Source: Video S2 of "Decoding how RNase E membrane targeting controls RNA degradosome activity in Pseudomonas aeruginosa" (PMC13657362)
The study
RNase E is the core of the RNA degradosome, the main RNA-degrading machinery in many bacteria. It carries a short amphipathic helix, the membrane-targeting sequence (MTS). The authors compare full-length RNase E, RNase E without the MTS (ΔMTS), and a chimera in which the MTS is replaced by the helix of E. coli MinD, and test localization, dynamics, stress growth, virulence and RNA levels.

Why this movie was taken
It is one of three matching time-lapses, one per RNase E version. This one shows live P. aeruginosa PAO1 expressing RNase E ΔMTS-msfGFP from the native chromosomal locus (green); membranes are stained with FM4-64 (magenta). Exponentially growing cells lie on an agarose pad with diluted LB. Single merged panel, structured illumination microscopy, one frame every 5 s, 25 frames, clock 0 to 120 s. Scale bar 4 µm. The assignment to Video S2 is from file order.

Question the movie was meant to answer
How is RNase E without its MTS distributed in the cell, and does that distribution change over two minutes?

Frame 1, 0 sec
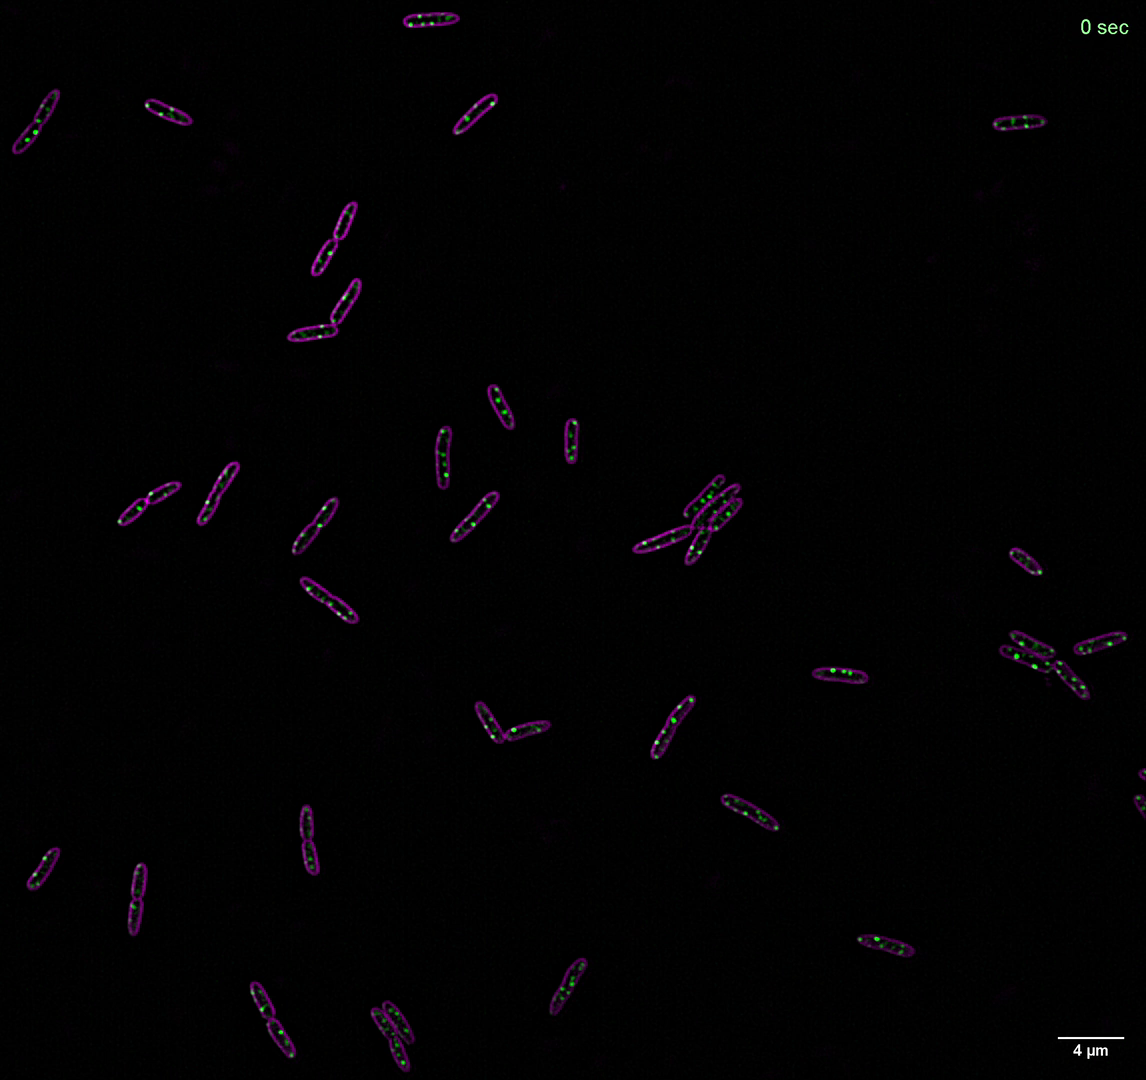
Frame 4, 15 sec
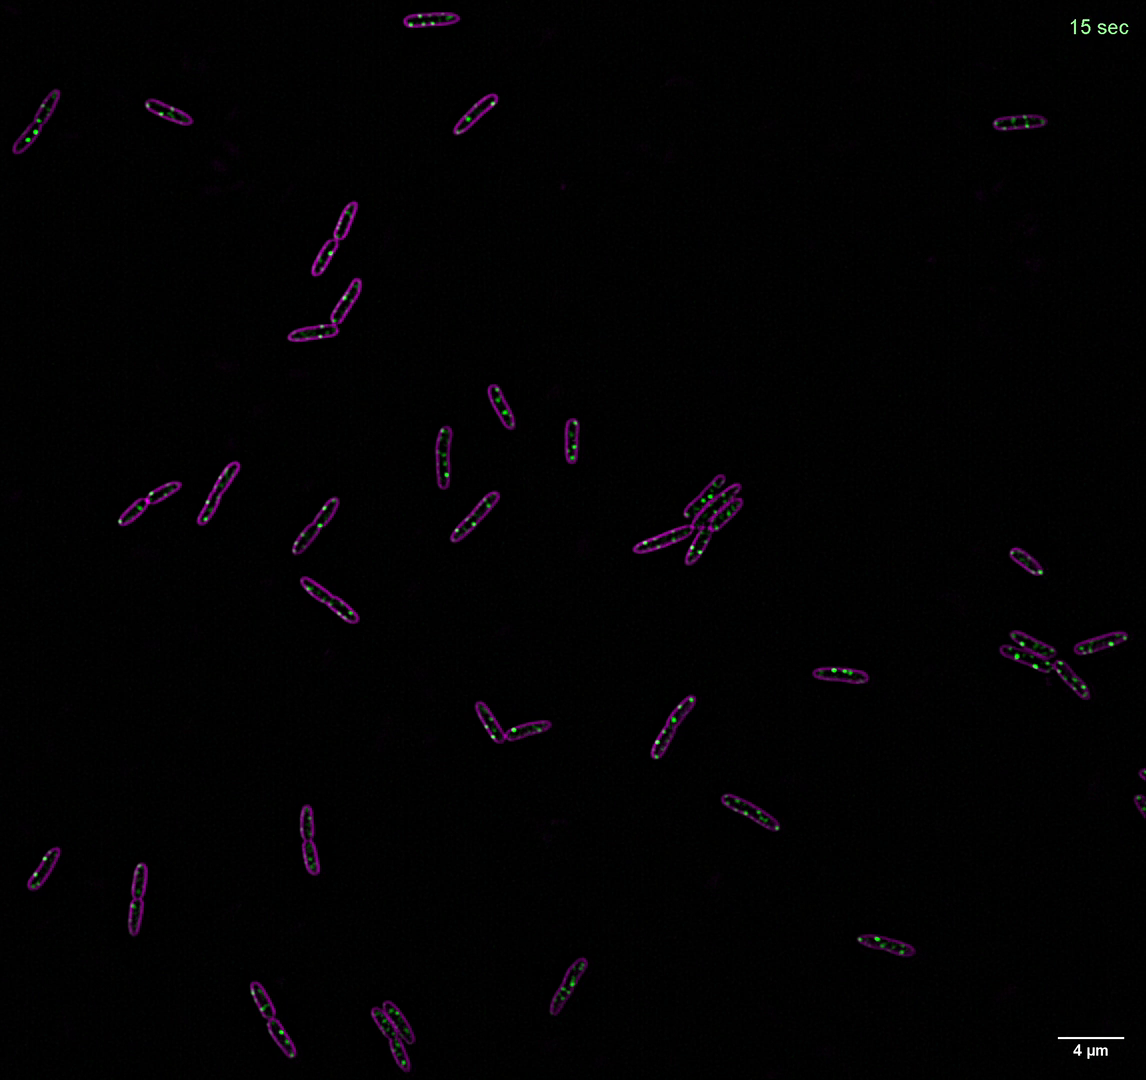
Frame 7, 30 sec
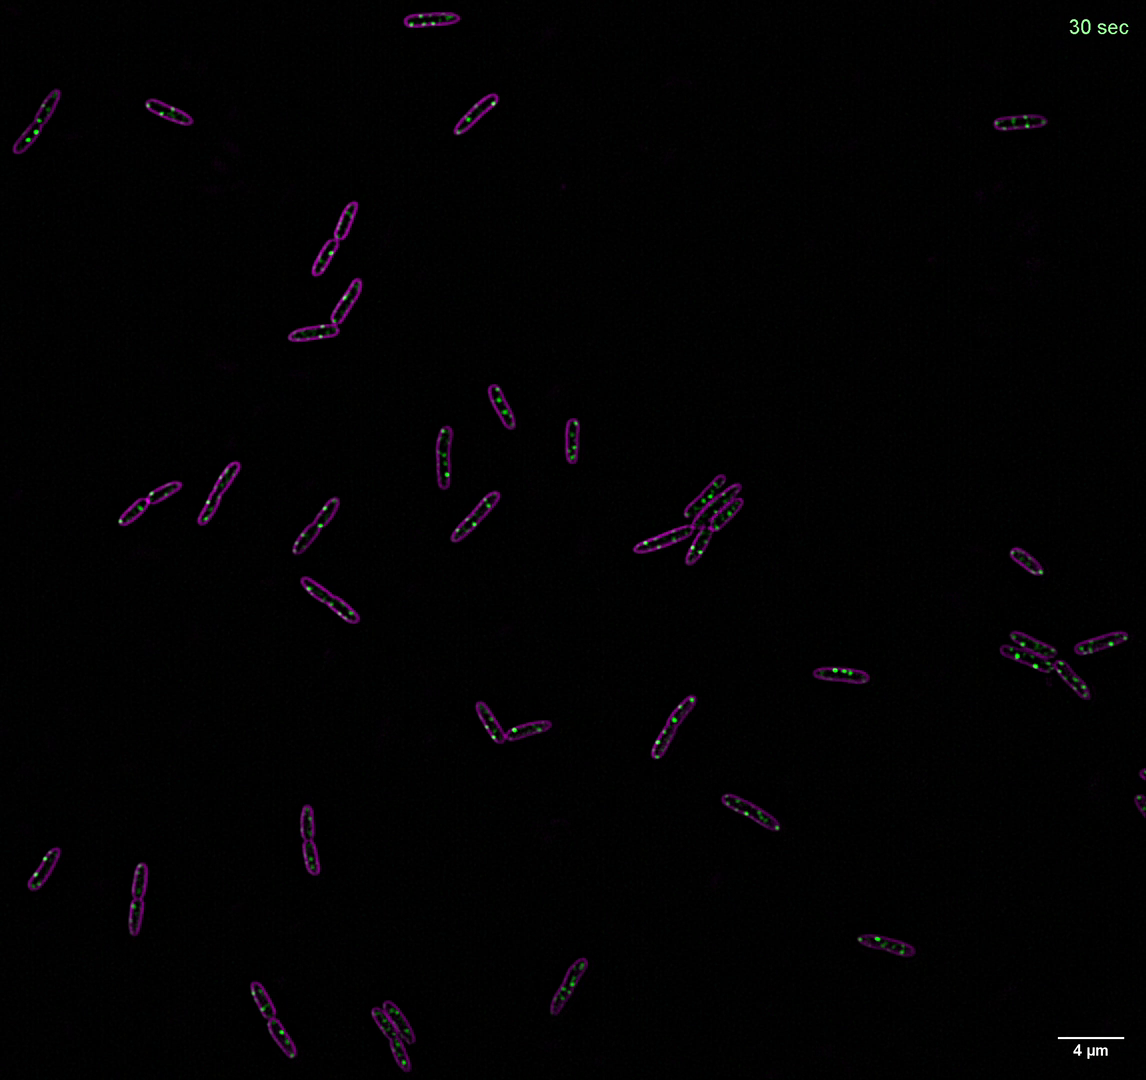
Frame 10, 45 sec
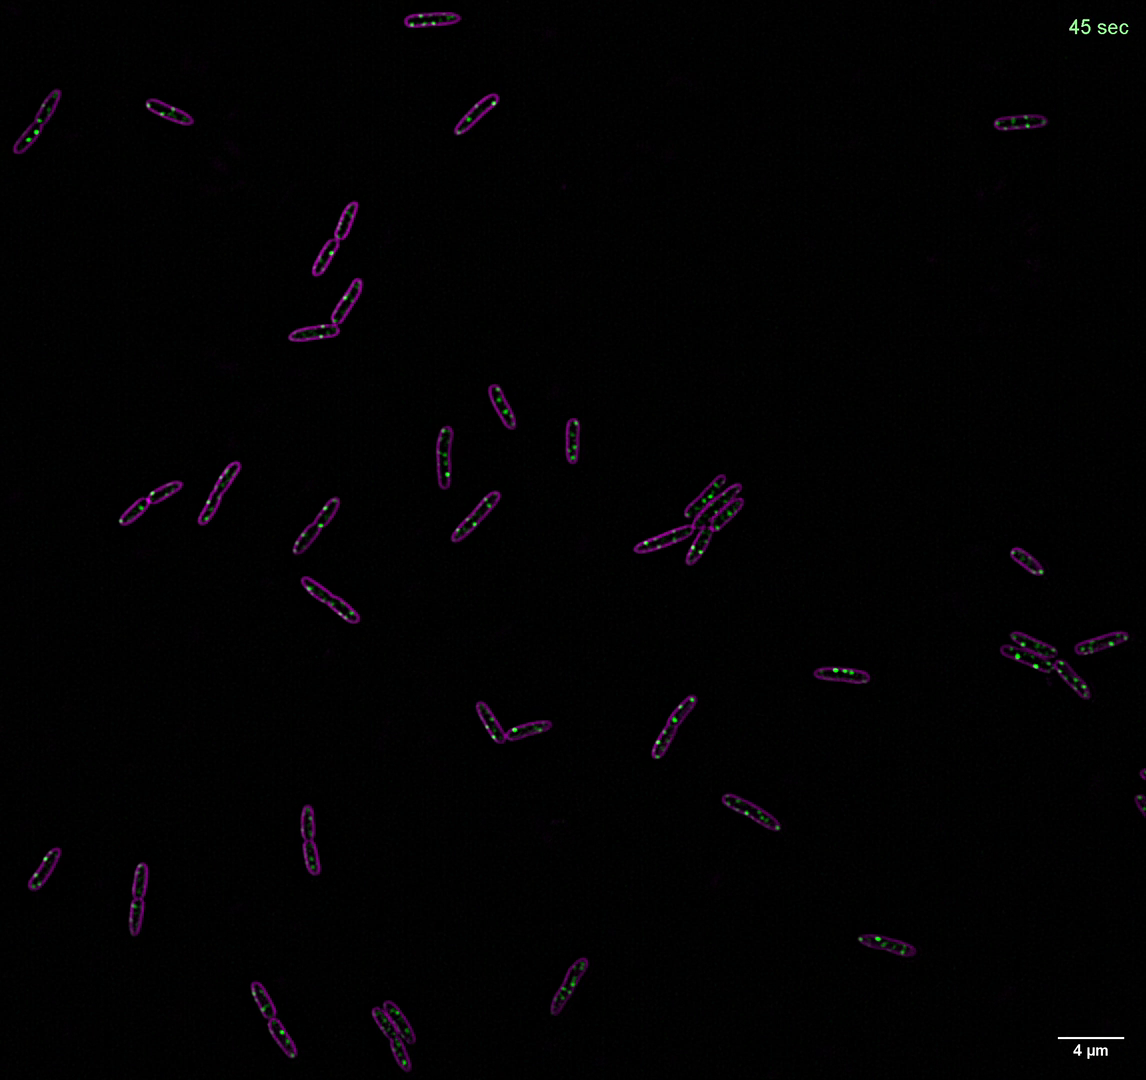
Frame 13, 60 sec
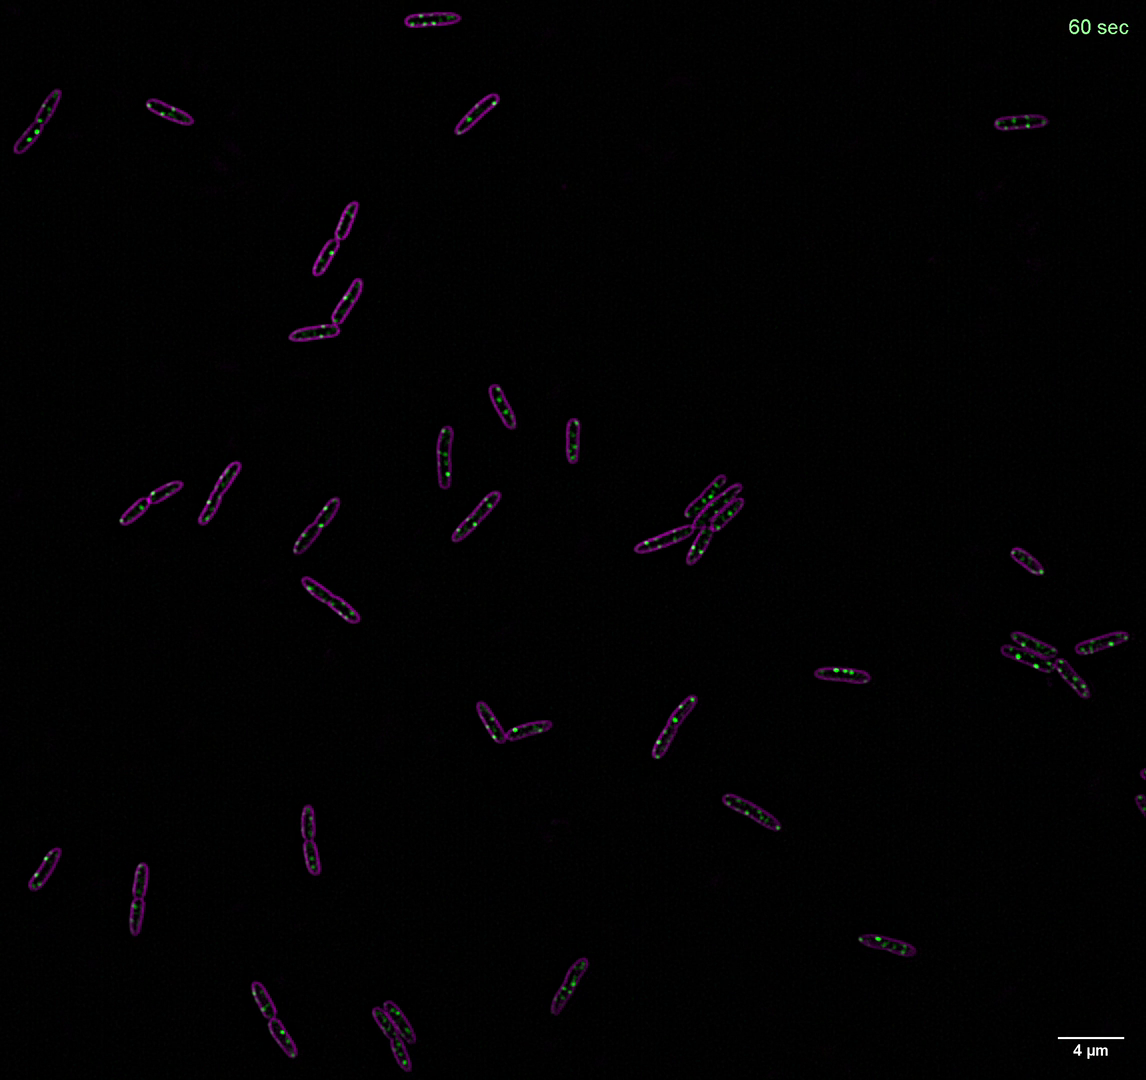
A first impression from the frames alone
RNase E without its membrane helix forms nearly immobile foci. Seen: the same bright foci can be followed in the same order in each cell for 120 s, with no clear fusion, splitting or passage between cell halves. According to the notes, about 90% stay within 0.12 µm, against about 30% for full-length RNase E. Unexplained: losing a membrane anchor might be expected to free the enzyme, and other work reports diffuse E. coli RNase E without the helix. Inference: the helix may keep RNase E assemblies small, short-lived or mobile at the membrane, and its loss may let them mature into slow condensates held by RNA or partners, or into solid aggregates. The study asks about this distribution, so the authors may already report the stillness; its material cause is the open part.

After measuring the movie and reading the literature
Unanchored RNase E clumps barely move
When the bacterial RNA-cutting enzyme RNase E loses its membrane anchor, its clumps in the cell stay in place for two minutes while many clumps of the normal enzyme change position or vanish, which is what the authors themselves report for this movie.

RNase E gathers with its partners into small bright assemblies. Here the enzyme lacks the helix that holds it to the membrane, and the question is whether its foci really stand still. Two limits come first: there is one movie per strain, and nothing available tests molecular exchange inside a focus.

In this movie they do stand still. After drift correction, 94.5% of 145 bright foci could be linked for 120 s, with a median net displacement of 0.030 µm. In 161 pairs within the same cell group, spacing changed by a median 0.019 µm; no pair fused and none of 121 late foci traced back to a shared origin. Five of 145 foci vanished and 1 of 121 was new. Dimmer foci recurred less well, 0.80 at 120 s, and jumps over 0.15 µm per step would count as losses.

The other strains behave differently: 130 of 145 helix-less foci recur at 120 s, against 72 of 285 full-length and 39 of 101 chimera foci. The gap survives matching for displayed brightness. One check went partly against the contrast: noise added to the helix-less frames reproduces the full-length loss at 5 s (0.67 against 0.66). But that noise leaves 0.61 at 120 s, where full length is 0.34. So slow rearrangement of full-length foci is shown; dissolution within 5 s, as the paper words it, is not established by my measurement.

As to cause, the first reader offered slow condensates held by RNA, or solid aggregates. The paper tests the second: rifampicin dissolves the helix-less foci (Figure S3D), protein levels are similar (Figure S2), and partners are still recruited. Misfolded aggregates are therefore unlikely. RNA-dependent, long-lived assemblies are the best reading, about 0.75. Whether they are fluid but trapped, or gel-like, is inference.

In E. coli, helix-less RNase E is diffuse. The authors discuss this and point to REER repeats that E. coli lacks; their earlier paper shows foci depend on RNA-binding motifs.

The finding is in the source paper: the text calls the foci 'severely stalled' and 'stationary', citing this video, and Figure 3 is titled for the immobilization. The Figure 3 image was not available, only its legend. What is added is a quantitative confirmation with noise and brightness checks. Interest as a discovery is low.

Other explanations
1. Solid misfolded aggregates. For: round, bright, still. Against (paper's tests): complete dissolution after rifampicin, partner recruitment, limited phenotype. A slow RNA-rich gel is not excluded. About 0.07.
2. Liquid-like inside but trapped by the nucleoid or crowding. For: spacing in same-group pairs changes by a median 0.019 µm, which concerns only whole-focus position. Against: nothing direct; untested. Compatible with the main explanation, about 0.4 as a contributing cause.
3. Brightness or noise difference making full-length foci only seem mobile. For: noise added to ΔMTS frames reproduces the full-length 5 s value (0.67 against 0.66), and display scaling differs between movies. Against: the same noise leaves 0.61 at 120 s, where full length is 0.34, and the gap holds in every displayed-brightness bin. The noise model is simple, not a full SIM simulation. As whole cause about 0.05.
4. Stressed or non-growing cells on this pad. For: one field, one movie, 120 s, no growth measured. Against: the same pad protocol is described for all time-lapses and the other strains change. About 0.06; not directly tested.
5. Repeated frames, drift or saturation. Against: checks. Under 0.02.

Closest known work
Nearest: PMC13657362 (opened, the source): same movie, same finding, same comparison strains and a rifampicin test of the aggregate idea. Left as new: only per-focus numbers and the noise and brightness checks.
PMC11964227 (opened, passages): P. aeruginosa RNase E foci need RNA and the AR1, AR4 and REER motifs and disperse with rifampicin; the 1-529 truncation lacks membrane localization and foci. MTS-only loss and stillness not seen in the passages read.
PMC4372235 (opened, passages): E. coli full-length RNase E forms short-lived membrane foci and ΔMTS is diffuse; opposite to P. aeruginosa ΔMTS.
PMC12594526 (opened, passages): E. coli ΔMTS is predominantly cytoplasmic in single-molecule work; no still foci in the passages read.
PMC8546579 (not opened, abstract only): E. coli short-lived puncta depend on transcription and polyribosomes.
PMC7757671 (not opened, abstract only): Caulobacter BR-bodies are labile and stabilized by an RNase E active-site mutant.

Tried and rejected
Distance change between neighbouring foci in full-length and chimera movies: only 2 and 4 usable pairs, not used. Per-cell-group correlation at 60 s: ΔMTS median 0.968 (30 groups), full length 0.73 (42), chimera 0.812 (15, one at 0.96); the full-length spread includes edge and clustered cells, so support only. My first noise argument, that the full-length 5 s loss shows fast turnover, was narrowed: noise alone can match that value; only the later decline is beyond it. Drift, repeated frames, saturation and bleaching as whole causes rejected. Two searches on confined condensates and membrane tethering gave no closer result.

